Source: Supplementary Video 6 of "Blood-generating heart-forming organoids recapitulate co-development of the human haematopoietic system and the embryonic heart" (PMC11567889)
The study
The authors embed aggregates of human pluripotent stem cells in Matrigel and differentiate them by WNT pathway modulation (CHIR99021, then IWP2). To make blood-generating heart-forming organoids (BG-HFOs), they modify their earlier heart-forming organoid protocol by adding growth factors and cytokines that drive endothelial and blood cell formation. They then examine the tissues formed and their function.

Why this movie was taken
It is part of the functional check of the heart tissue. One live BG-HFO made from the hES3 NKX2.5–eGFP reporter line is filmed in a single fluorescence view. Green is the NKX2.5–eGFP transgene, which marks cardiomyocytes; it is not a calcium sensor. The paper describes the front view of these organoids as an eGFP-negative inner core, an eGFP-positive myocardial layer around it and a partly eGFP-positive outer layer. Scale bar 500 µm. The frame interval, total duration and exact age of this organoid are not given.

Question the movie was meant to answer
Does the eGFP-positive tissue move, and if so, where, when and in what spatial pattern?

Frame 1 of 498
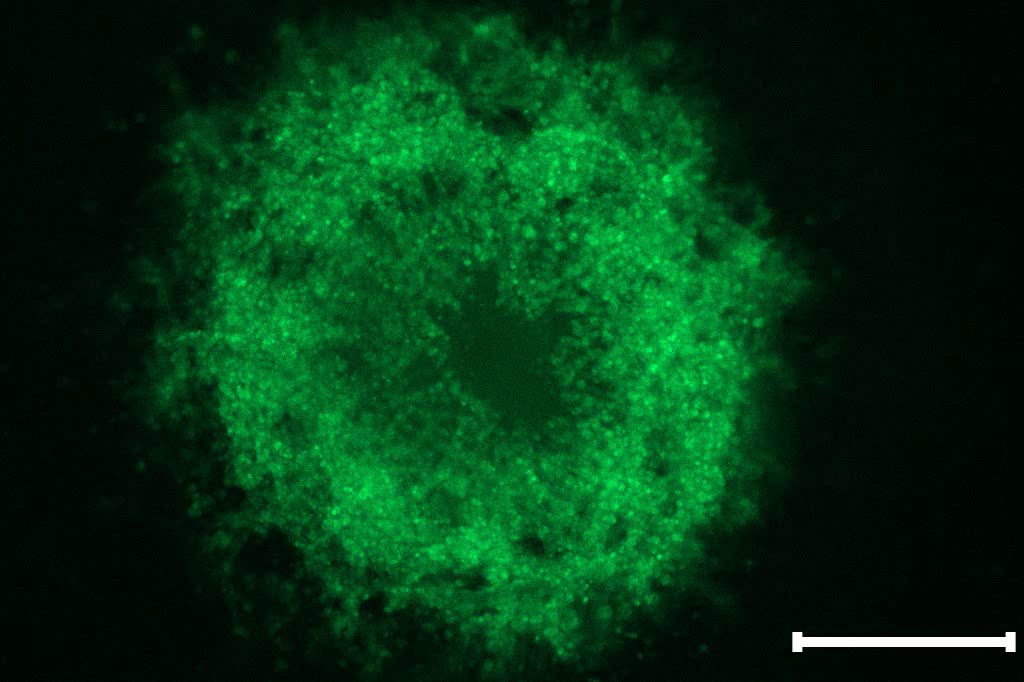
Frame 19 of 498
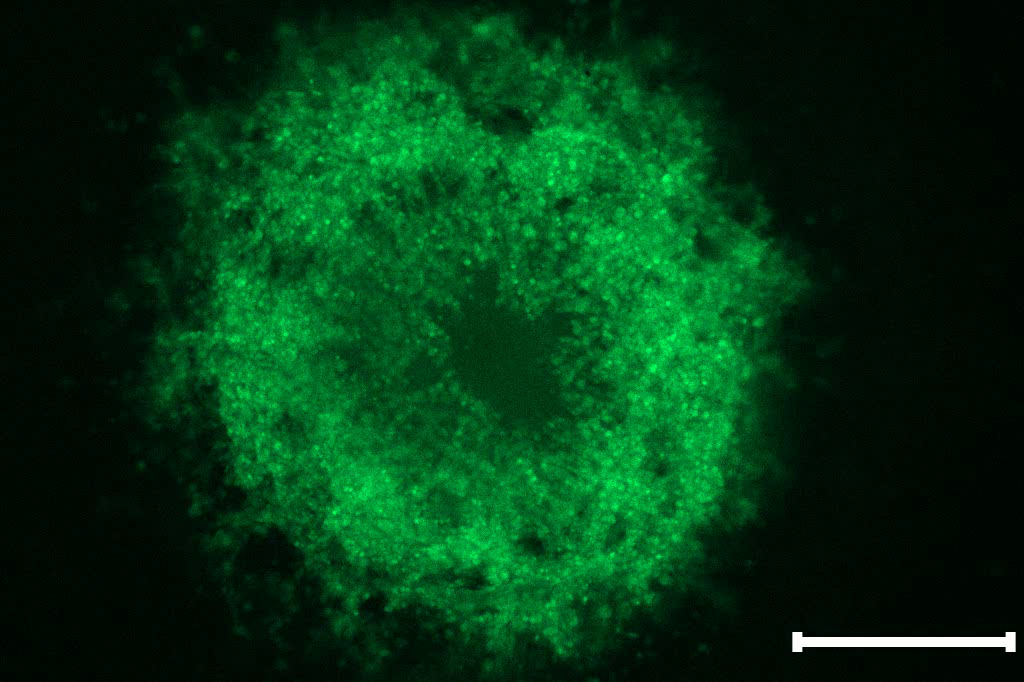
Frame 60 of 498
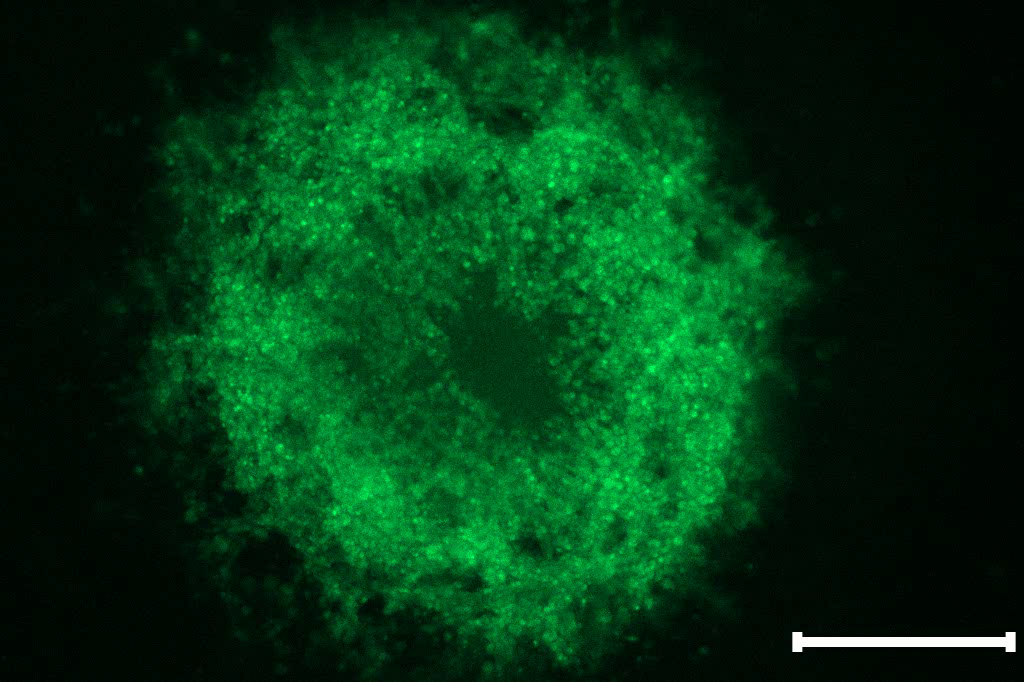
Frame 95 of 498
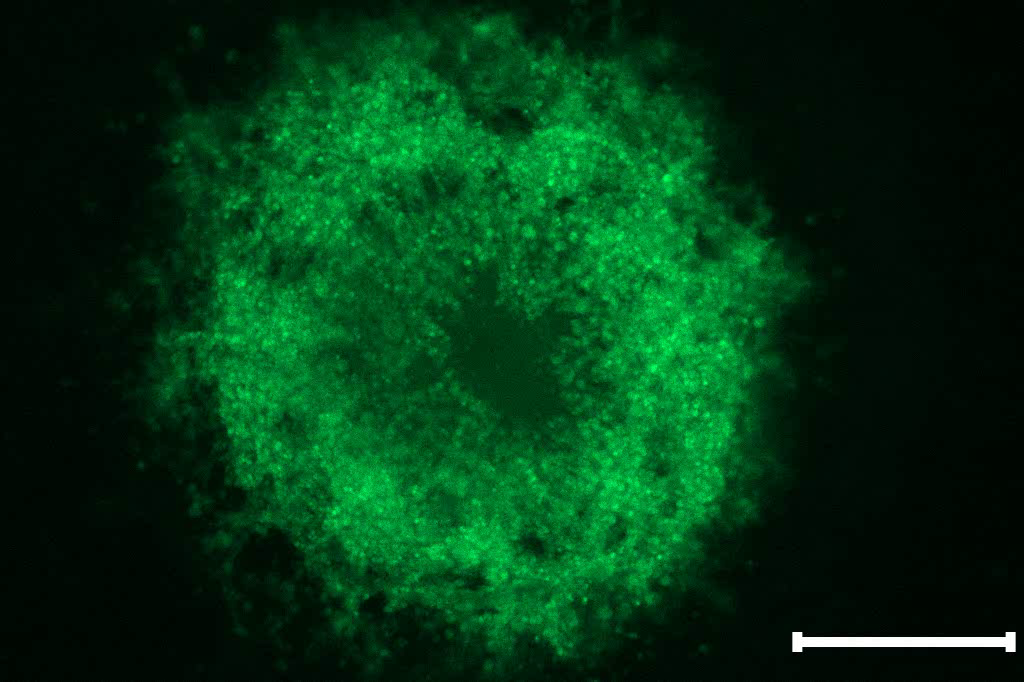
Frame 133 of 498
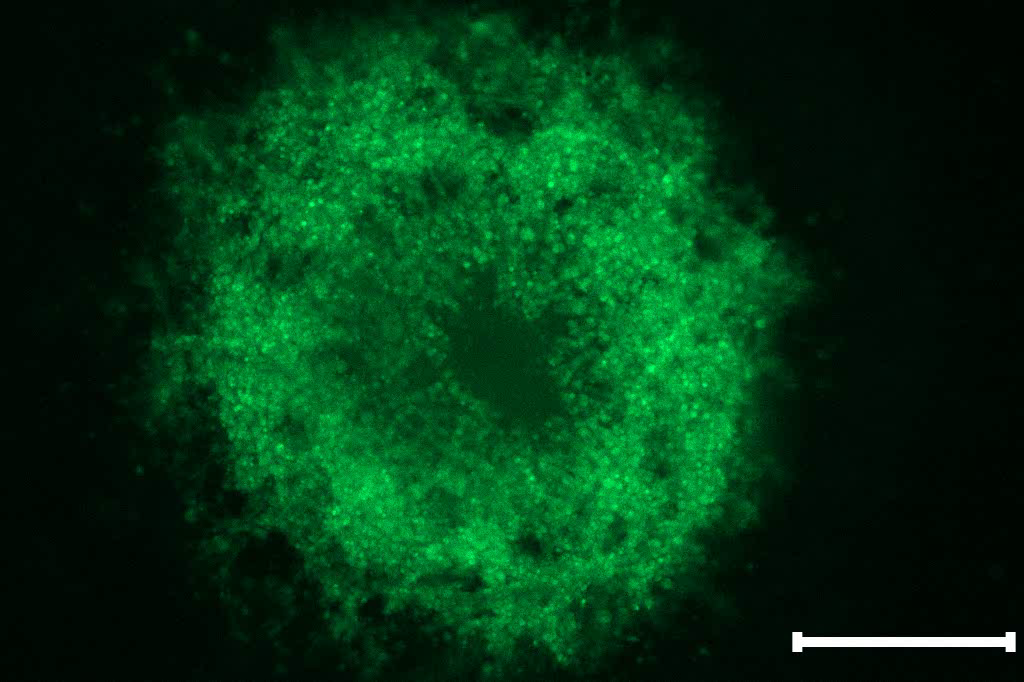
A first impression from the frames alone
The first, unseen onset can be dated to about frame -6, so the movie opens with a short interval like those at its end. Seen in frames: the flank is about 8 µm from rest at frame 1 and again about 8 µm from rest at frame 19, seven frames after the frame-12 onset. Because beat shape is nearly constant, the same phase puts the unseen onset near frame -6, which gives an opening interval of about 18 frames. The next intervals are about 49, 28 and 46, and the last few are again 17-19. The notes describe a slow rhythm that quickens late. This estimate suggests instead that the fast interval already existed at the start. Inference: the pacemaker switches between fast and slow states, so steadily accumulating light-induced warming is a poor sole explanation. Handling, or a light-onset effect that fades and returns, remains possible.

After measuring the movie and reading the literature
The movie opens just after an early beat
The first frames of this one heart-organoid movie catch the tail of a beat that began about 19 frames before the first full beat, so a short gap was already present at the start, but 15 gaps are too few to show that the rhythm flips between two speeds.

What cannot be tested comes first: there are no timestamps, no light-off period and no longer recording, so the cause of the rhythm is open, and everything below concerns one organoid.

The opening frames show the end of a contraction. Frame 1 sits 2.21 pixels from rest on average; frame 19, seven frames into the next beat, sits 2.24 pixels away. The map of motion around the ring matches too: correlation 0.984 with frame 19 and 0.99 with the same phase of the following two beats, against at most 0.76 for rising or peak phases. Frames 2-11 then show the usual slow tail.

The date is close to the reader's, with one correction. From frame 1 to frame 2 the tissue advances 2.2-2.3 frames of beat phase in five of five templates, where known neighbours advance about one. Probably one frame is missing. Dating from frame 2 gives an opening interval of 18.5-19.4 frames with similar beats, or about 18 with all beats. I give 17-20. The last three intervals are 17-19, so the opening one is as short.

The biological reading is weaker. Of 14 visible intervals, four are 20 frames or less, all among the last five, none among the first nine. Beat width changes little, which argues against a change in camera speed. The order is not a steady acceleration, which argues against warming alone, but the visible 28-frame interval already showed that. A two-group fit is preferred over one group, in favour of switching; intermediate intervals and a gradual run from 51 to 34 speak against it. With 15 dependent values, switching is possible but unproven. Early dimming is somewhat faster than later dimming, so a light-onset or handling effect stays open.

Two spread patterns also recur, in 6 and 8 of 14 beats, and frame 1 resembles the first. This is only a lead: two-group clustering did not recover them, differences are below one frame, one such beat falls in the slow period, and short gaps precede both patterns.

Of four testable other movies, two are irregular and two nearly regular; one opens with short intervals that lengthen. The source paper reports contraction patterns and one rate per organoid, not intervals. The nearest paper, PMC9541716, describes irregular intervals, runs of short ones and switching origins in mouse cultures; PMC6773847 covers human stem-cell rhythm variability. What remains new is a timing correction to this movie and one more instance of known behaviour.

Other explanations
1. Light-onset or handling effect, fading and later followed by heating: about 25% as a contributor. For: the pre-beat baseline falls faster early (-1.12, -0.65, -0.20, -0.47 units per 100 frames, then mostly -0.3 to -0.46); the first value is partly beat tail. Against: nothing dates the light onset. Not testable here.
2. Stray or shifted frame 1 as the whole explanation: under 3%; frames 2-11 show the tail independently. A missing frame after frame 1 is likely (about 90%) and changes the date by only 1-2 frames.
3. Frames dropped in diastole shorten the gaps: about 5%. Against: residual motion 0.29 px at frame 11 and 0.31 px at frame 30, the same phase of the next beat; rest steps uniform. Losses in a fully still interval cannot be excluded without timestamps.
4. The unseen beat was unusually long: about 10%. The frame-12 beat is itself wider (5.83) than the rest (4.98-5.58); using it as template gives 19.4.
5. Changing start site causes the short gaps: about 10%. Two spread patterns exist, but short visible gaps precede both: 18 before B, 17 and 19 before A.

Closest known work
Nearest: PMC9541716 (opened, passages), mouse ventricular cardiomyocyte cultures: intervals fluctuate irregularly, with runs of short intervals and long pauses; the origin switches often; short intervals go with smaller pattern changes. Same: irregular intervals and runs of short ones. Differs: mouse cultures, electrodes, a 15-min record; here one human organoid and 15 intervals. Left as new: only this instance and the corrected timing of this movie's start.
PMC6773847 (opened, passages): beat rate variability in hESC and hiPSC cardiomyocytes; most Poincare plots ellipsoid. Same: human stem-cell rhythm variability; differs: no early and late fast intervals described in the passages read.
PMC9135279 (opened, passages): software that detects pacemaker translocations in two-dimensional cultures; relevant to the A/B lead.
PMC8192303 (opened, passages): parent organoid paper; circular and wavefront patterns, no interval variability in the passages read.

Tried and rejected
Rejected: frame 1 as rise phase or rigid jump; dating from frame 1 without the gap correction; late-beat tails, whose leave-one-out errors reach several frames because of baseline drift; dimness of frame 1 as evidence of a gap; A/B pattern as cause of short gaps; exact multiples of one short period, since 28, 39 and 44 do not fit. One tracking run failed on a library argument and was rewritten. Onsets in other movies come from mean intensity and are approximate. Not possible: timestamps, untrimmed recording, light-off control.

